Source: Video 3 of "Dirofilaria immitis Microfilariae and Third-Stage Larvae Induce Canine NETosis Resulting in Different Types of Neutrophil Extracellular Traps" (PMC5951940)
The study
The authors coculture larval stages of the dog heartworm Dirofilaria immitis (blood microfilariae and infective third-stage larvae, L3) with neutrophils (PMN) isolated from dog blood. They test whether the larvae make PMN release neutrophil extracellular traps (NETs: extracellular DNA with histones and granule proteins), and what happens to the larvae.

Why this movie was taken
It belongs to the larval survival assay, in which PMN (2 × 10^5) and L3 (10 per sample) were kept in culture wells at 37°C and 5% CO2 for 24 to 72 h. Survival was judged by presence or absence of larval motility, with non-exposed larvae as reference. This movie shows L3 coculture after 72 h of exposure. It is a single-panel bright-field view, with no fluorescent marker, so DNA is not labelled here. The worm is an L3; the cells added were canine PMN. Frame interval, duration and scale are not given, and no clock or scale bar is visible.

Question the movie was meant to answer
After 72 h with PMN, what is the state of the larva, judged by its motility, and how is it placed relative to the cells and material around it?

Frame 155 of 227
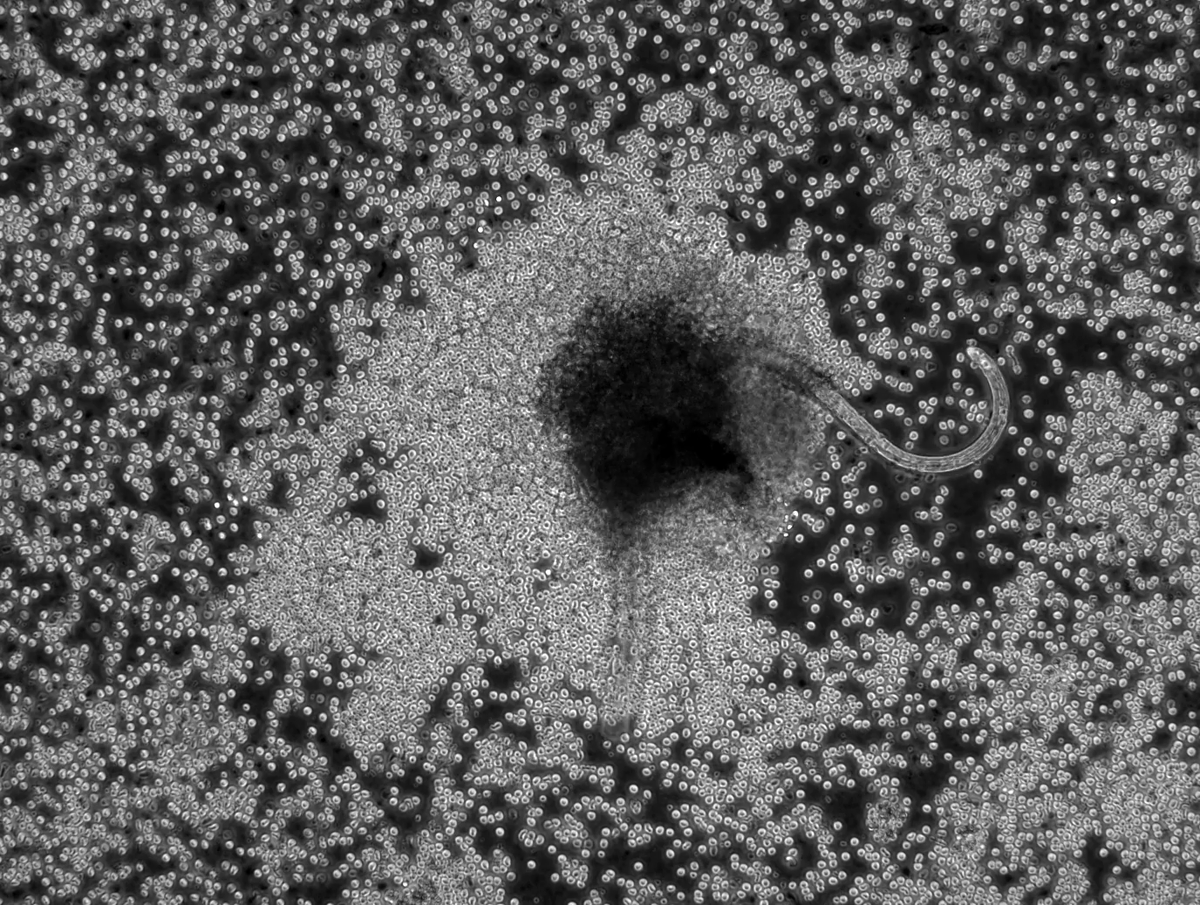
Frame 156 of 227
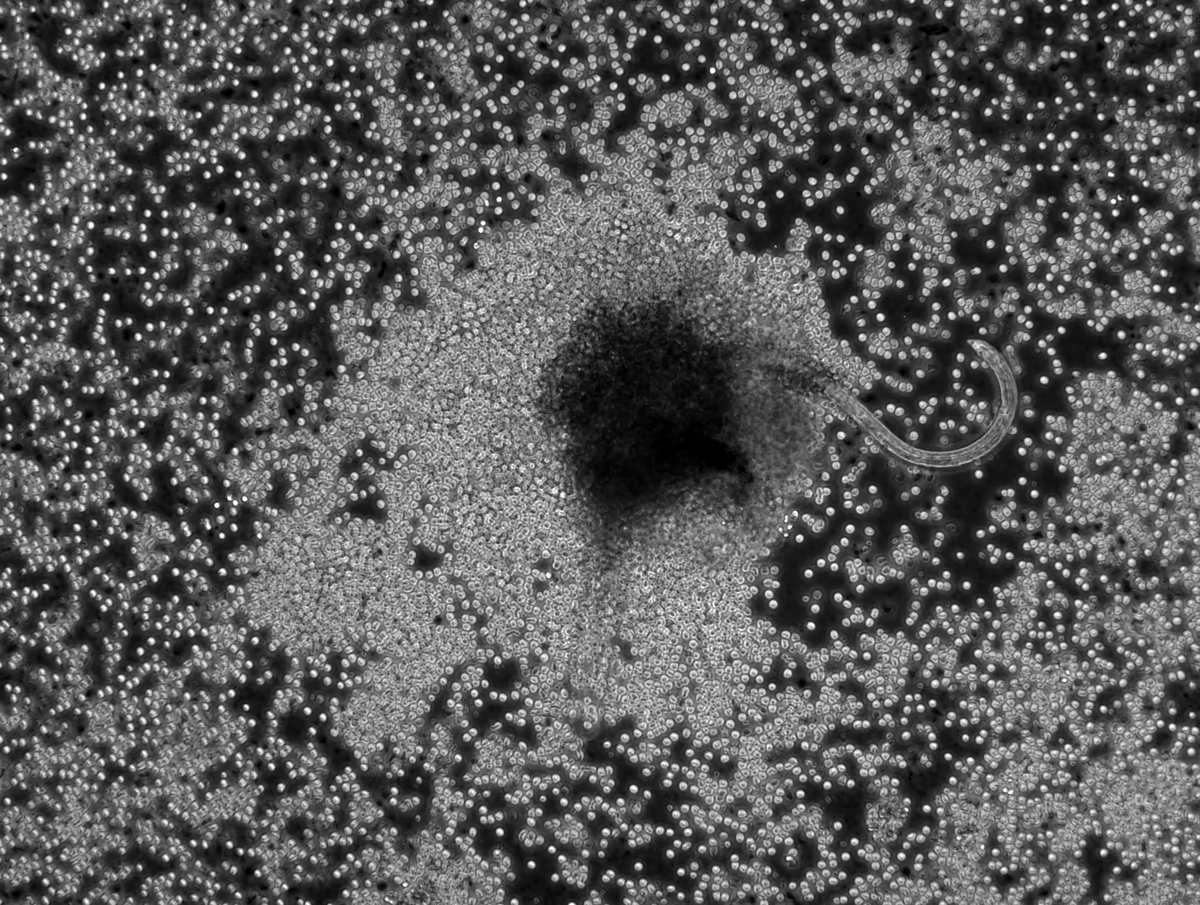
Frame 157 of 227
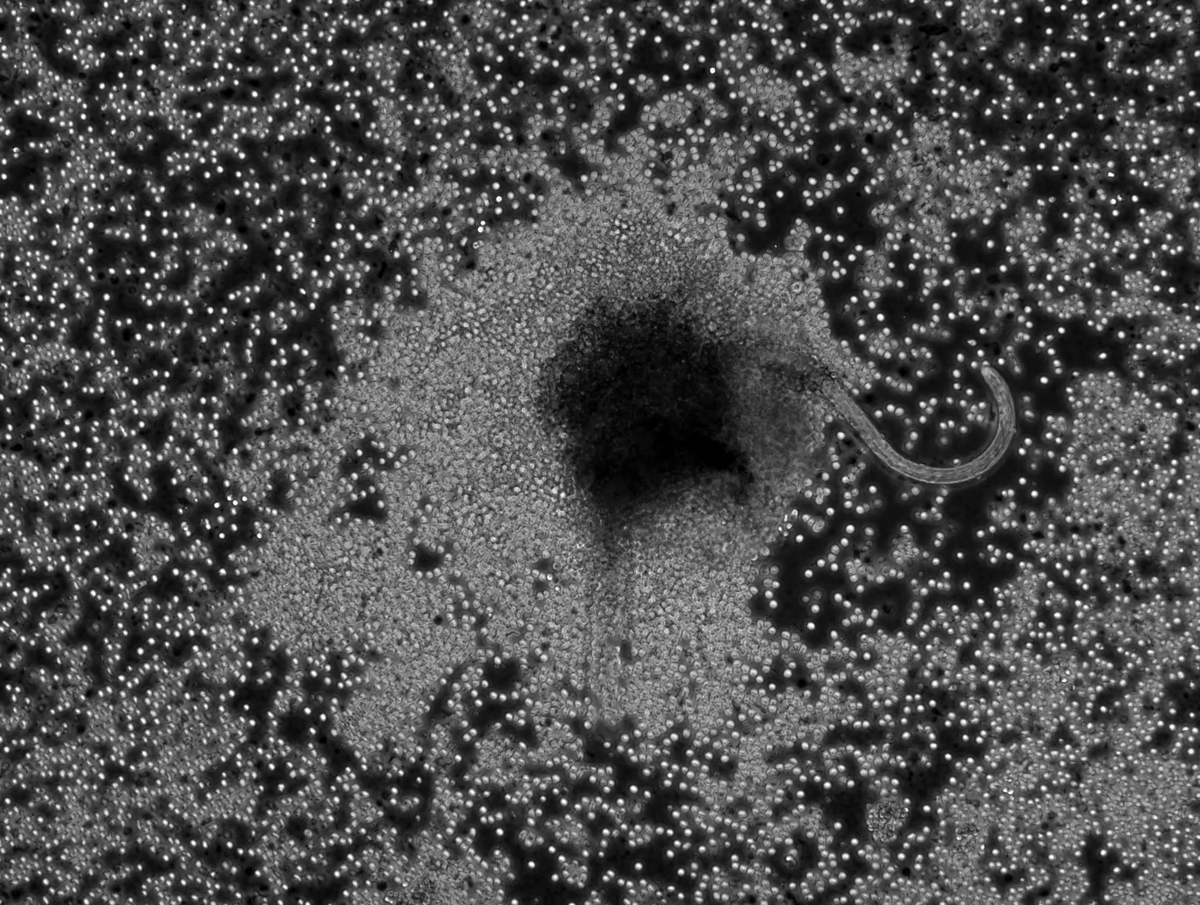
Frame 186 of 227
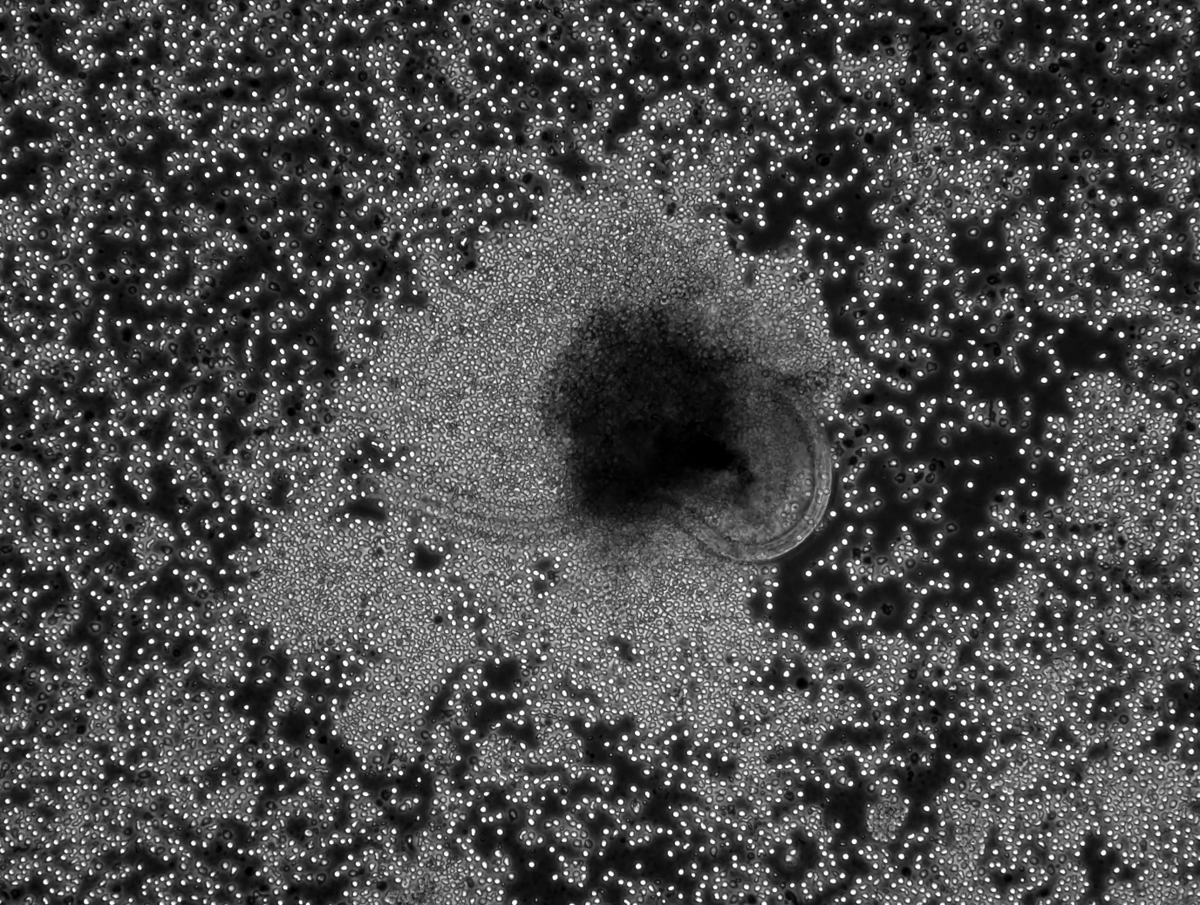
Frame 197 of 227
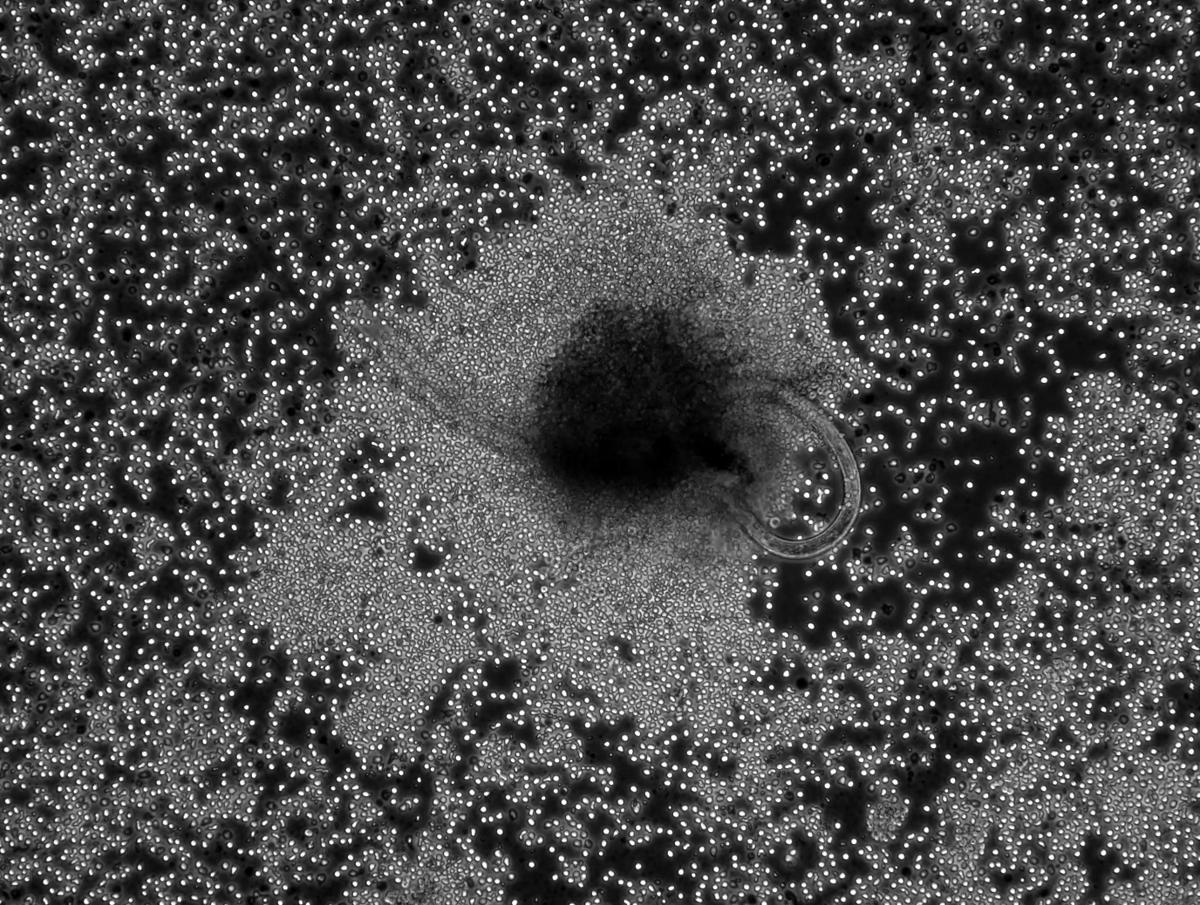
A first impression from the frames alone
Lasting remodelling follows the one large stroke in which both exposed parts turn the same way round the core. Between about 157 and 201 the free part swings from one side of its entry to the other, and the far strand turns from below the core to its upper far side, in the same rotational sense. The core then changes from a squared to a teardrop outline, and the entry cells are displaced and not restored by 227. In the earlier large reversal, about 65-114, the two parts turned in opposite senses and the core largely kept its shape. Opposed bending can balance its torque inside the body, whereas co-rotation puts a net torque on the grip. The clump may therefore resist flexing but yield to twisting, with a yield threshold as in a soft network. This is one event, and it overlaps the tip-wedge contact, which is a rival cause.

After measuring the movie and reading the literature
Trapped worm reshapes its cell clump late on
In one film of one live heartworm larva held in a clump of dog neutrophils, the clump shifts and changes shape late in the film and has not gone back by the last frame, but the film cannot tell whether a twist, a lengthwise push or simply a new worm pose is the cause.

Neither the cause nor the permanence of this event can be settled here: there is 1 event in 1 larva, no early pose closely recurs afterwards, and the two other movies cannot test it.

The larva is alive at 72 h. It passes through an opaque clump of cells, with one part free on the right and a blurred part on the left. The first reader proposed that a stroke in which both parts turn the same way twisted the clump past a yield point.

The late reshaping is real. The background is still to 0.3 px and exposure steady after 158. The core centroid, which had ranged over 9 px in frames 28-140, moved about 26 px left between 187 and 220; only 3-4 px came back by the end. Outline overlap with frame 187 fell to 0.67. Dark cells at the entry slid at about 199-203 and stayed displaced.

The reader is right that the 75-114 stroke was opposed and left the outline largely intact (overlap 0.918), although internal texture changed. Co-rotation is only partly right. Net from 161 to 201 both parts turn clockwise, but by about 85 and 18 deg, and the signs agree in 3 of 5 successive windows. About a third of the far-strand sweep passed while the core still resembled frames 33-49. The new state appears at about 190-199, when two things coincide: the fastest turning, and a folded free part with its tip against the core edge.

Lengthwise thrust is slightly favoured because the core shifts more than it rotates. Against this, summed rotation tracks core change better than differential rotation (though free-part movement alone does as well), the core continues left while the tip backs out, and the far end's outward reach late on exceeds that at frame 90 by only 12-26 px. I put thrust at 35%, pose dependence at 30%, torque at 25%.

Before 190 the core's texture partly follows the worm's pose. Afterwards, at matched pose distance, late cores are less like early cores (0.39, 28 pairs) than earlier ones are like one another (0.52, 52 pairs). That favours history dependence, but pairs share frames and the film ends within 27 frames of the main shift, at an unknown frame interval.

The source paper says only that the larva is motile in aggNETs, which it calls rigid; DNA is unlabelled here. The nearest known work describes anchor-like holding of moving Haemonchus larvae by NET clumps. What is left as new is one measured, unrecovered clump shape change.

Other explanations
1. Pose-dependent shape, not yet relaxed (about 30%). FOR: before 190 the core partly revisits states when pose recurs (33-49 and 161-185; NCC falls from 0.59 to 0.47 with pose distance), and its spike points along the far strand. AGAINST: at pose distance 20-30 deg, 28 late/early pairs give NCC 0.39 and IoU 0.72, against 0.52 and 0.86 for 52 pairs all up to 191 (pairs share frames, so are not independent).

2. Torque yield, the first reader's reading (about 25%). FOR: net same-sense turning from 161 to 201; the 185-193 window, at onset, has the largest same-sense rotation after 160; the opposed 65-114 stroke kept the outline, and no equal lasting shift followed an opposed stroke, so the reader's refuter did not fire. Summed rotation correlates with short-lag core change (rho 0.46 texture, 0.57 outline) better than differential (0.22, 0.33), n = 45 overlapping windows. AGAINST: free-part rotation alone does as well (0.47, 0.51); signs agree in only 3 of 5 windows; about a third of the far-strand sweep (161-185) passed without a new core state; little core rotation; further change at 203-220 when far-strand net turning had nearly stopped. Exposed angles do not give torque on the grip.

3. Fatigue or local break at the entry (about 8%). FOR: abrupt entry-cell step at 199-203. AGAINST: 34 of 54 px of left-edge shift came earlier.

4. Focus, exposure or stage artefact (about 2%): background still, exposure steady after 158.

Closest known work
PMC4661960 (opened, passages; Haemonchus contortus): nearest. Movies of live larvae held by aggNETs, with an anchor-like effect of fine NETs reducing forward motility. Same: a moving larva tethered to a NET clump. Left as new: only a measured shape change of such a clump that was not undone within one film. I could not view those movies, so they may show it. 
PMC5951940 (opened, passages; source): same movie, motile L3 in aggNETs; no clump mechanics. 
PMC7788973 (opened, passages; D. immitis L3 with jird cells): cells stay attached even when disturbed; other cells, no mechanics. 
PMC5282800 (abstract opening only): slug and snail haemocyte traps entrap lungworm larvae. 
PMC5234842 (abstract opening only): Brugia microfilariae and NETs; killing, not mechanics. 
PMC12732175 (abstract opening only): NETs soften fibrin clots; a different material. 
Searches on NET viscoelastic yield and worms in yield-stress material returned nothing matching.

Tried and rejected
Frame-to-frame patch tracking drifted across the focus change and jumped when the worm crossed a patch; used only to confirm a still background. The first polar kymograph was mis-centred; checks returned no picture; a check failed on a missing module. An automatic angle tracker locked on to static lines, so seeded tracking was used; this too sits partly on a static line near 235-240 deg in frames 25-60 and 170-185. Direct patch matching has few matches over long spans after 190 and large residuals, so its rotation values are weak. The automatic far-tip finder failed on some frames; tip positions were read from its maps. The outline drop across 140-160 (IoU 0.84) spans the refocusing and is close to ordinary early/early values (0.86-0.88), so I do not count it as reshaping by an opposed stroke. All calls are used.

